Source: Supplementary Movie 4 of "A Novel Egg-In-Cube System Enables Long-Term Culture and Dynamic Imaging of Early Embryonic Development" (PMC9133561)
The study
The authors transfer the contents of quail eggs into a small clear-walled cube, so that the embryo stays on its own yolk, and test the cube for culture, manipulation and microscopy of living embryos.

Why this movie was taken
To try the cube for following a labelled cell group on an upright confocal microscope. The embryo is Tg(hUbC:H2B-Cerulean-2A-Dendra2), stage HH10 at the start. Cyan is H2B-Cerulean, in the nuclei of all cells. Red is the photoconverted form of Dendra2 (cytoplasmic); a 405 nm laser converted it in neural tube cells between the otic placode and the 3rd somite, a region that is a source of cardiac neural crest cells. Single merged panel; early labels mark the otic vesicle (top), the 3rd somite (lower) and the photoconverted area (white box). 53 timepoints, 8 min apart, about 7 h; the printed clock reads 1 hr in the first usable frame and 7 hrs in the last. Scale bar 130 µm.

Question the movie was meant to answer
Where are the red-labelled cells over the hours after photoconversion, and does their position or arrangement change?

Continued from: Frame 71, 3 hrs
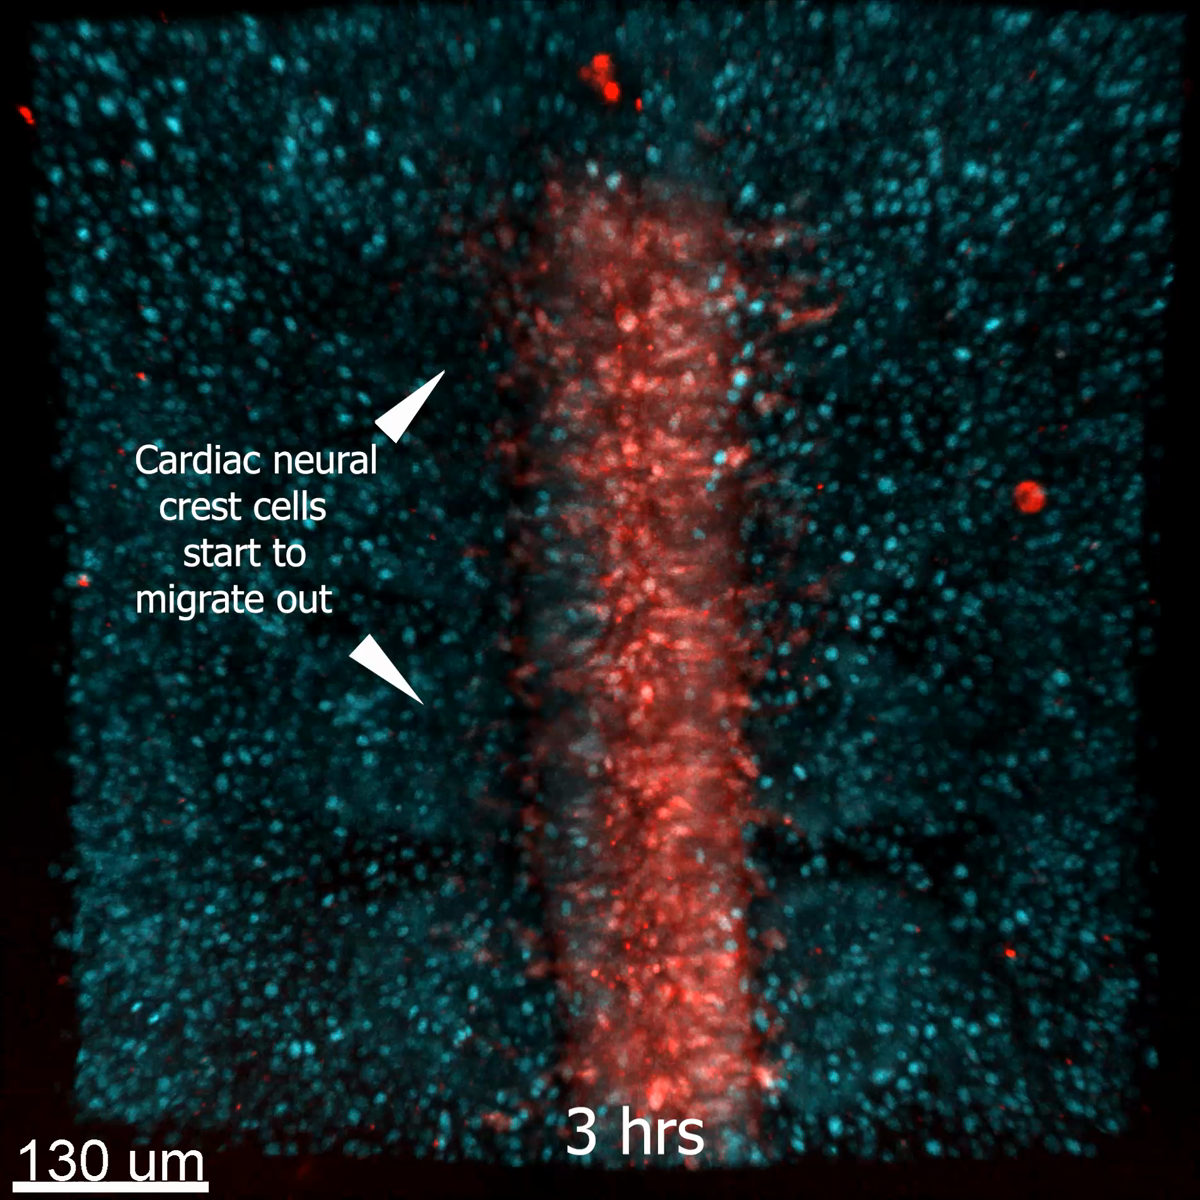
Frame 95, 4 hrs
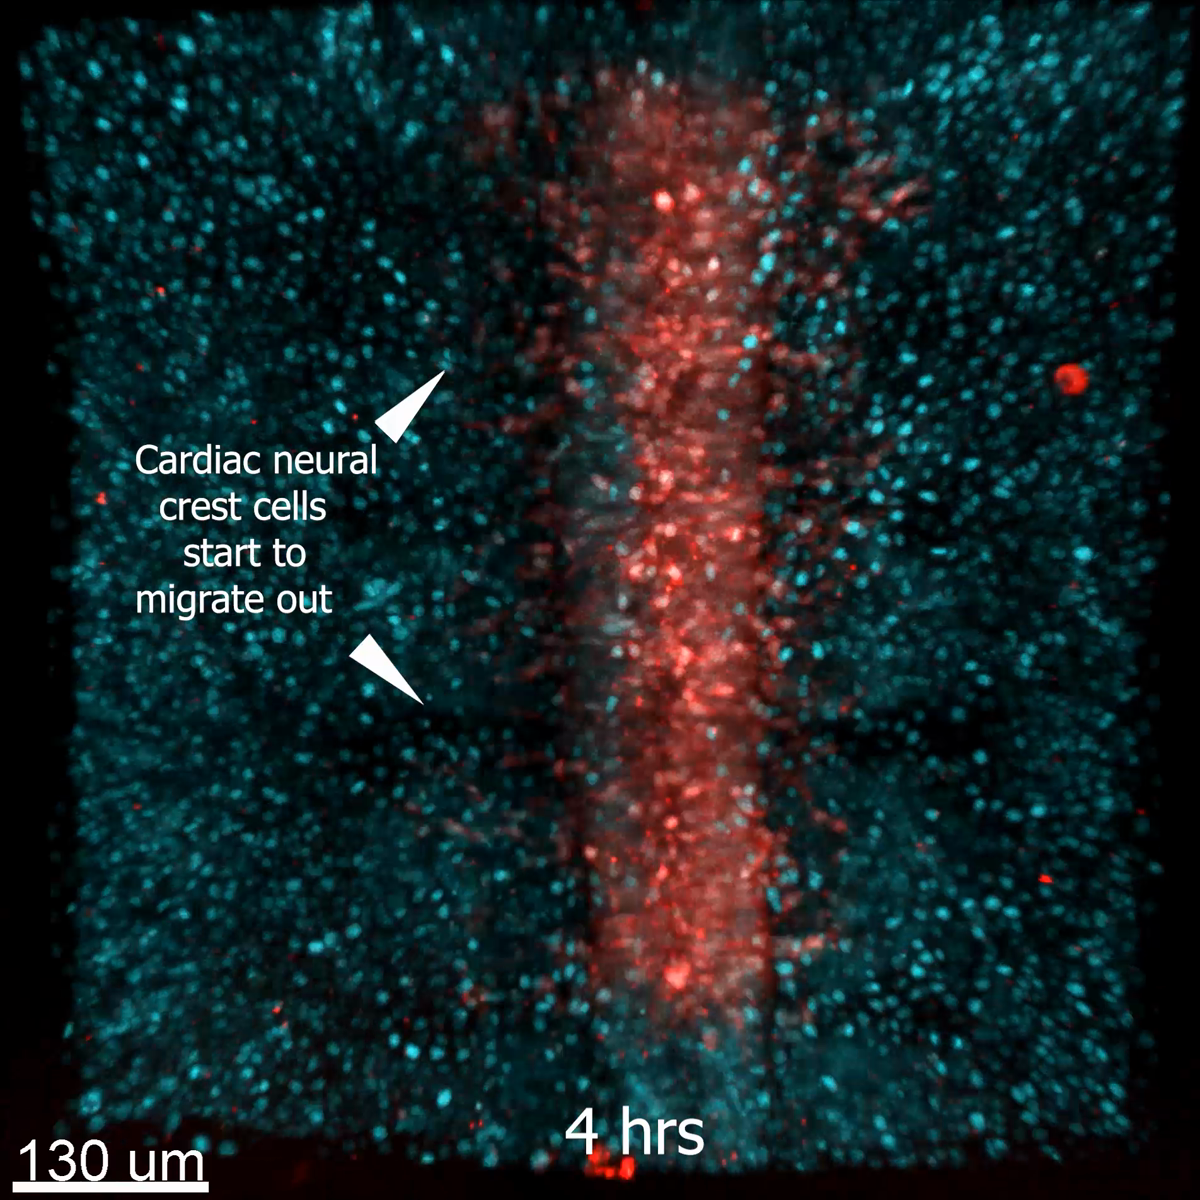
Cardiac crest cells are now clearly leaving the labelled hindbrain on both sides. On the round-body side, the leading rostral Dendra2-positive cells reach about 110 µm from the tube, against 70 µm before, and others fill the gap behind them as a loose group. On the opposite side the rostral front went from roughly 55 to 75 µm. The gain built up gradually over nearly an hour while the embryo slid about 75 µm rostrally, mostly late in the interval. Late on, the round body also came to lie about 15 to 20 µm farther from the tube, so a slight roll accounts for part of the gain on that side. The rest, and the spread on the other side, remains as migration of roughly 0.4 to 0.5 µm/min.

Emigration is also advancing caudally. Beside the somite behind the cleft, labelled cells on the round-body side extend about 45 to 55 µm outward, where they hugged the margin earlier. On the opposite side a drawn-out group has spread from about 60 to 90 to 100 µm. Caudal cells on that side are thus as far out as rostral ones, which argues against a simple rostral-to-caudal wave.

The labelled segment is still about 625 µm long, with unconverted neural tube visible beyond its caudal end, so most labelled cells remain as neuroepithelium. The crest cells probably crawl between ectoderm and mesoderm, but this view does not resolve depth.

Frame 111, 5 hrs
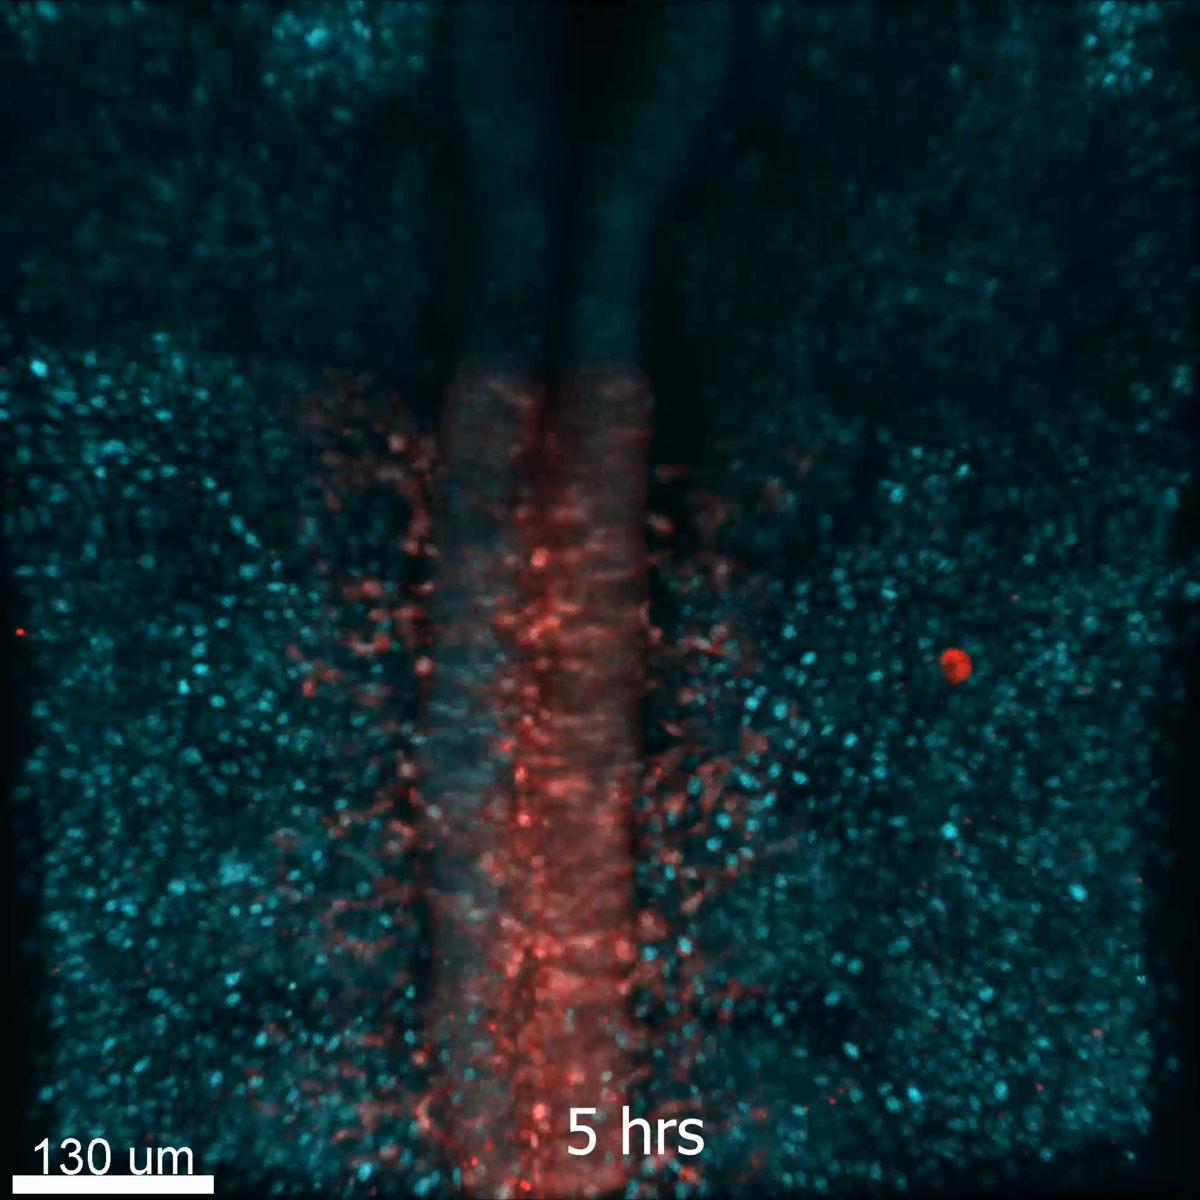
Cardiac crest cells have spread farther from the hindbrain and now lie as loose, separate cells in both flanks. On the round-body side the leading rostral cells crept on to about 120 µm from the tube. The view then jumped by more than 200 µm, exposing more rostral tissue and apparently a deeper level with fewer covering nuclei, and those leading cells mostly dropped out of sight. Losing them in one step suggests that they lie nearer the surface than this level, rather than that they retreated.

Around mid-segment, the farthest Dendra2-positive cells lie about 90 to 105 µm from the tube on both sides, against roughly 60 to 75 µm before. Much of that gain came with the same jump, so it may partly reflect cells becoming easier to see.

The neural tube now shows two walls around a dark midline lumen, widening toward the unconverted hindbrain. The weakly converted strip is therefore one lateral wall. Labelled cells beyond it, clear of the tube, support emigration from the dorsal midline over that wall. Both walls stay labelled, presumably as neural progenitors; the caudal end has left view.

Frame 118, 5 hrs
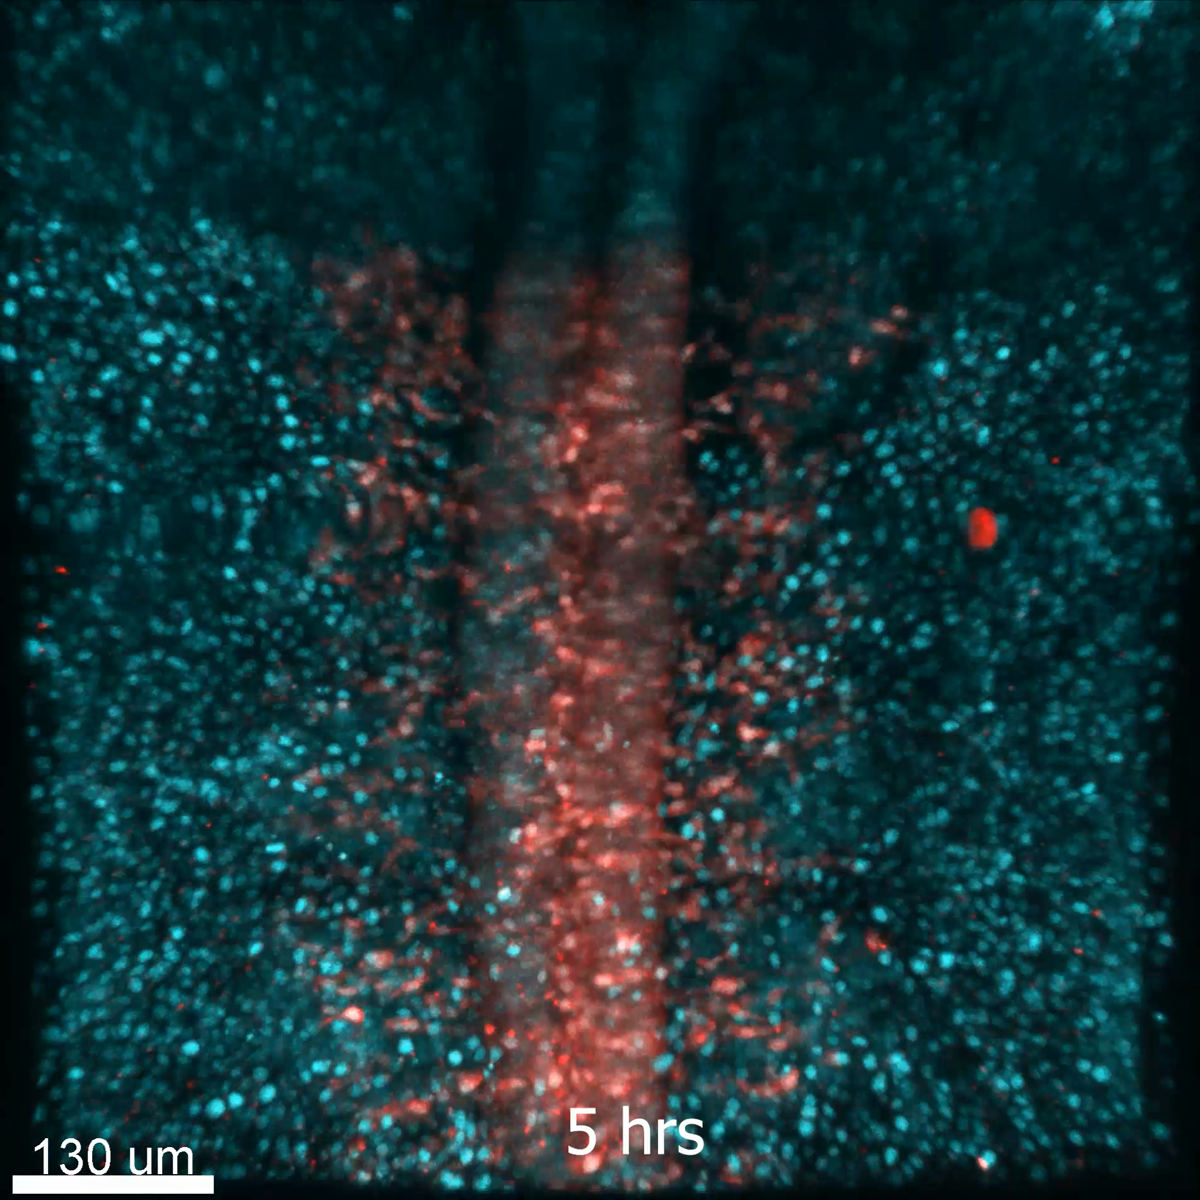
Cardiac crest cells occupy both flanks, and emigration now spans the full visible length of the labelled hindbrain. On the round-body side, the leading rostral Dendra2-positive cells lie about 140 µm from the tube, where only faint cells near 100 µm were visible before. On the other side the front went from roughly 95 to 110 µm, and a looser but fuller group fills the space behind it. Caudally, bright cells extend at least 110 µm out on both sides.

Most of the rostral gain must be improved visibility, since crawling that far in two timepoints would be implausibly fast. At the first of them the round body faded, and a dim oval structure, largely unconverted and probably the otic vesicle, stood clear beside the rostral tube with no labelled cells over it. At the next the round body was back near its old place and labelled cells covered the oval. The imaged level therefore went deeper and then shallower, and those crest cells probably lie dorsal to the oval. The tissue also shifted about 80 µm rostrally, bringing caudal levels into view.

The tube remains about 130 µm wide with both walls labelled. Bright cells persist along its midline, probably including crest yet to leave. Outside, labelled cells intermingle with unconverted nuclei, so they are dispersing as individuals or loose groups, not as a sheet.

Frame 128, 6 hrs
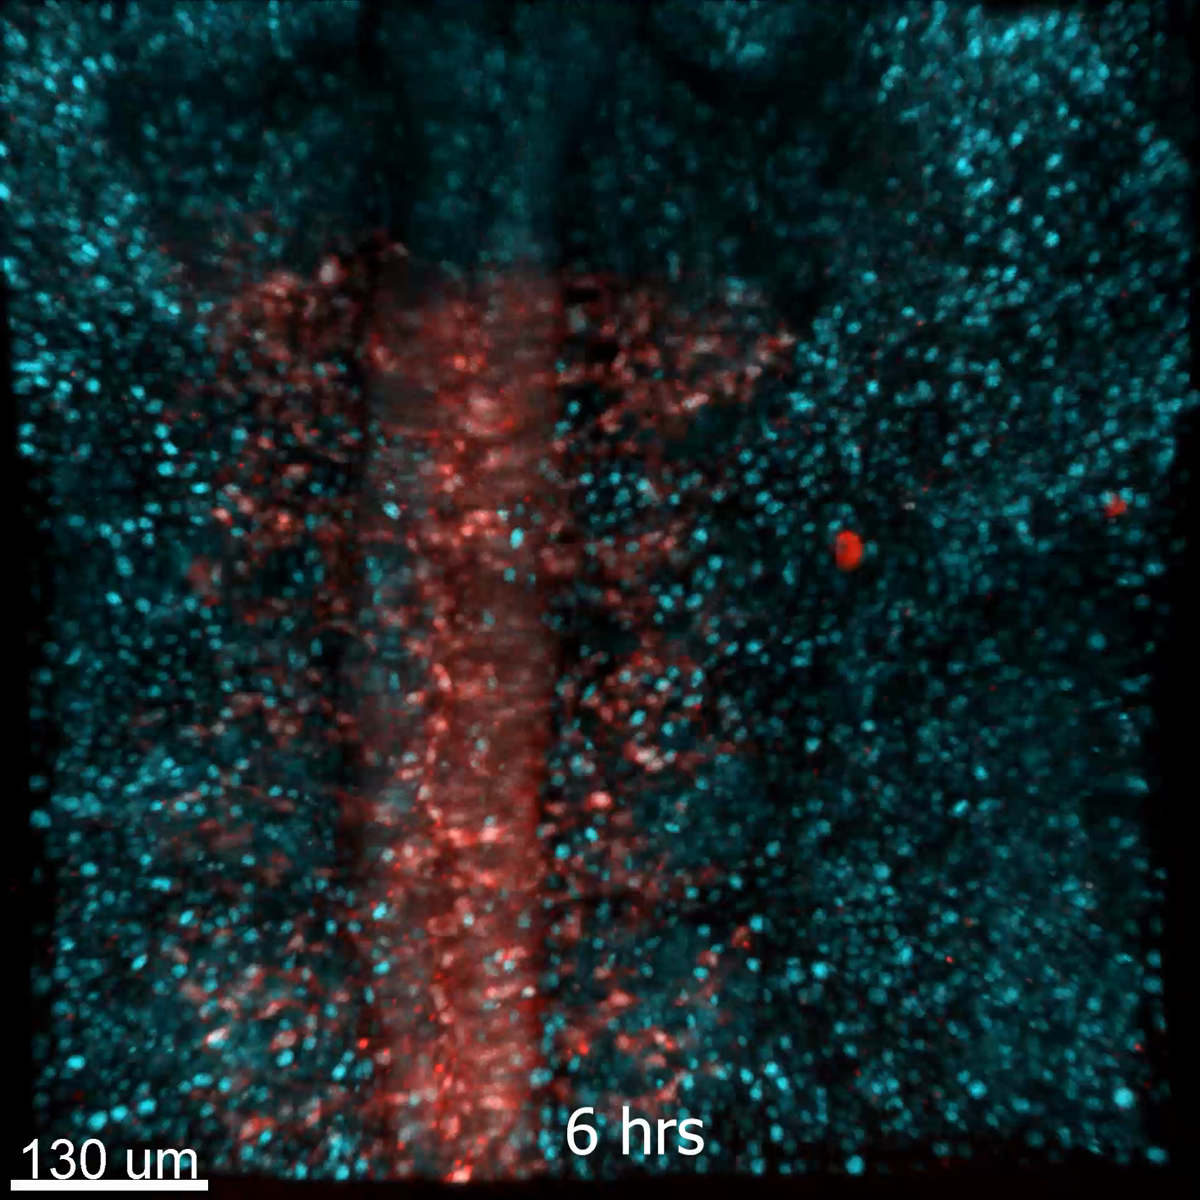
The leading cardiac crest cells have nearly paused, while the loose rostral scatter on the round-body side has become a fuller wedge tapering away from the tube. Its tip lies about 150 µm out, against 140 µm before. Most of the filling appeared at one timepoint, when more surface nuclei also came into view, so it reflects a shallower level at least as much as followers moving in. On the other side the front stays near 100 µm, and caudally the leading cells hold near 135 µm. Slower leaders could reflect crowding or resistance from flanking tissue, but cells may also be moving deeper, which this view would miss.

The wedge covers the place where the oval, probably the otic vesicle, stood bare at a deeper level, so in projection its cells overlie that structure. In older chick embryos hindbrain crest curls around the vesicle's caudal margin just beneath the ectoderm (PMC2405773). The straight rostral edge may simply be the conversion boundary.

Late on, the whole view moved about 80 µm sideways and changed scale, while the round body kept its distance of about 195 µm, so the field was probably re-centred. A transverse band of bright labelled cells kept its place in the tube, supporting a resident neuroepithelium.

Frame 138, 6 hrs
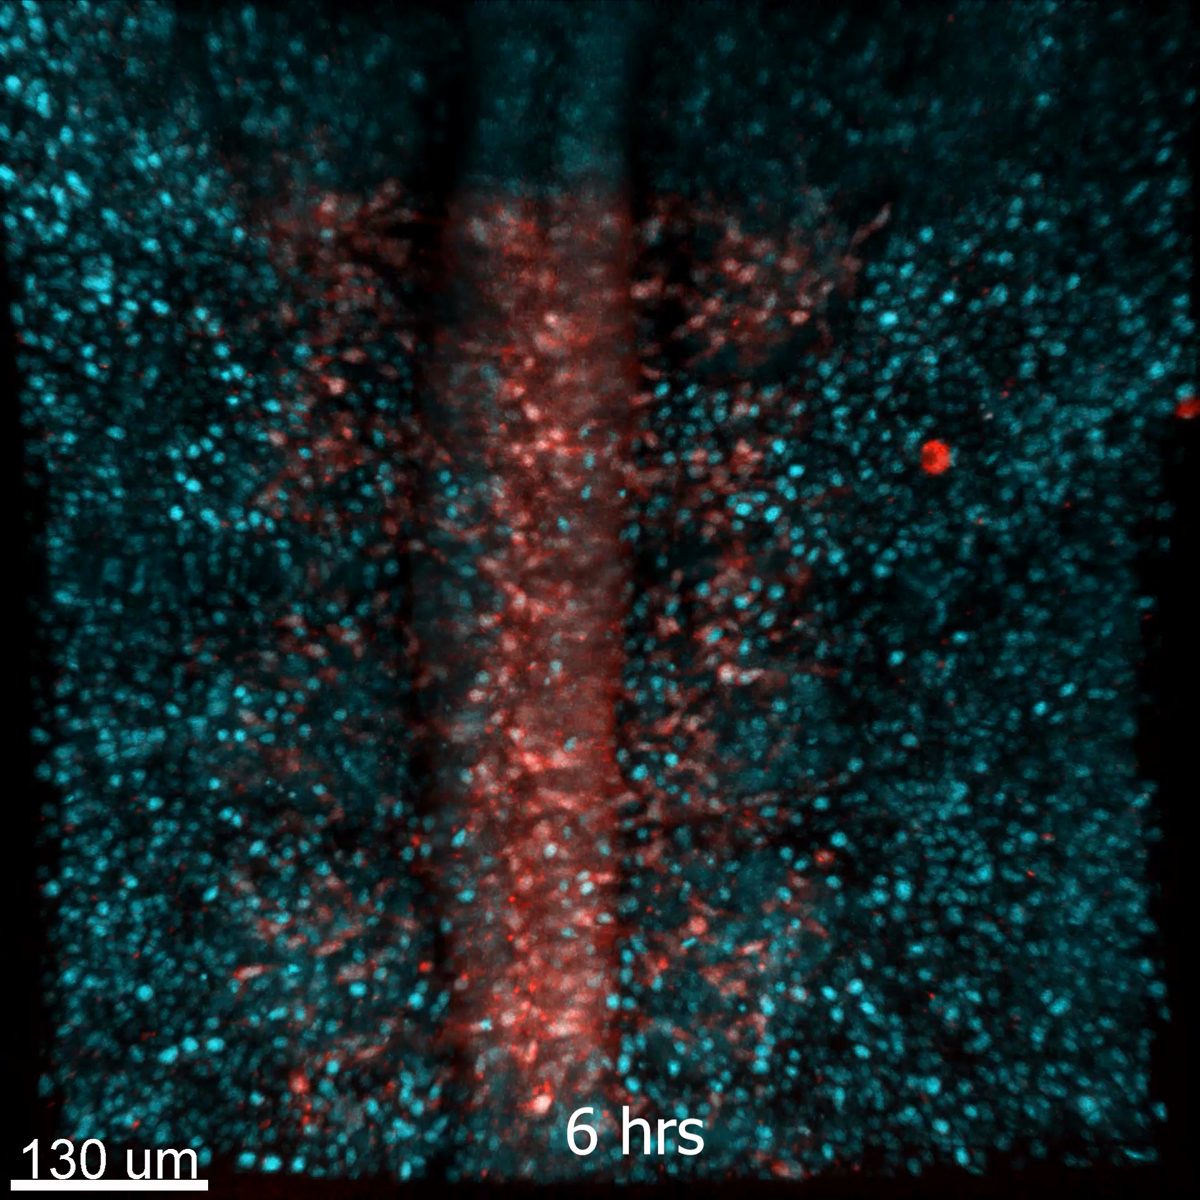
Cardiac crest cells at the rostral end are still migrating, and the leaders on the round-body side are now turning slightly rostrally as well as outward. The wedge's tip lies about 170 µm from the tube, against 150 µm before, and has moved roughly 25 µm closer to the rostral limit of the label. The gain built up over several steps; the round body stayed near 195 µm for most of them, reaching about 205 µm only in the last shift, so tilt explains only part of it. The apparent pause I described was therefore brief or a visibility effect.

The tip cell is drawn out along this path, as expected of a crawling cell. It may be following the edge of the otic vesicle, but this view does not show what guides it.

Caudally, the front holds near 135 µm. Labelled cells there lie along and between the dim, probably somitic blocks, and one near a block's rostral border stretches laterally with little net advance. The bright transverse band again kept its place within the tube while the embryo drifted about 70 µm.

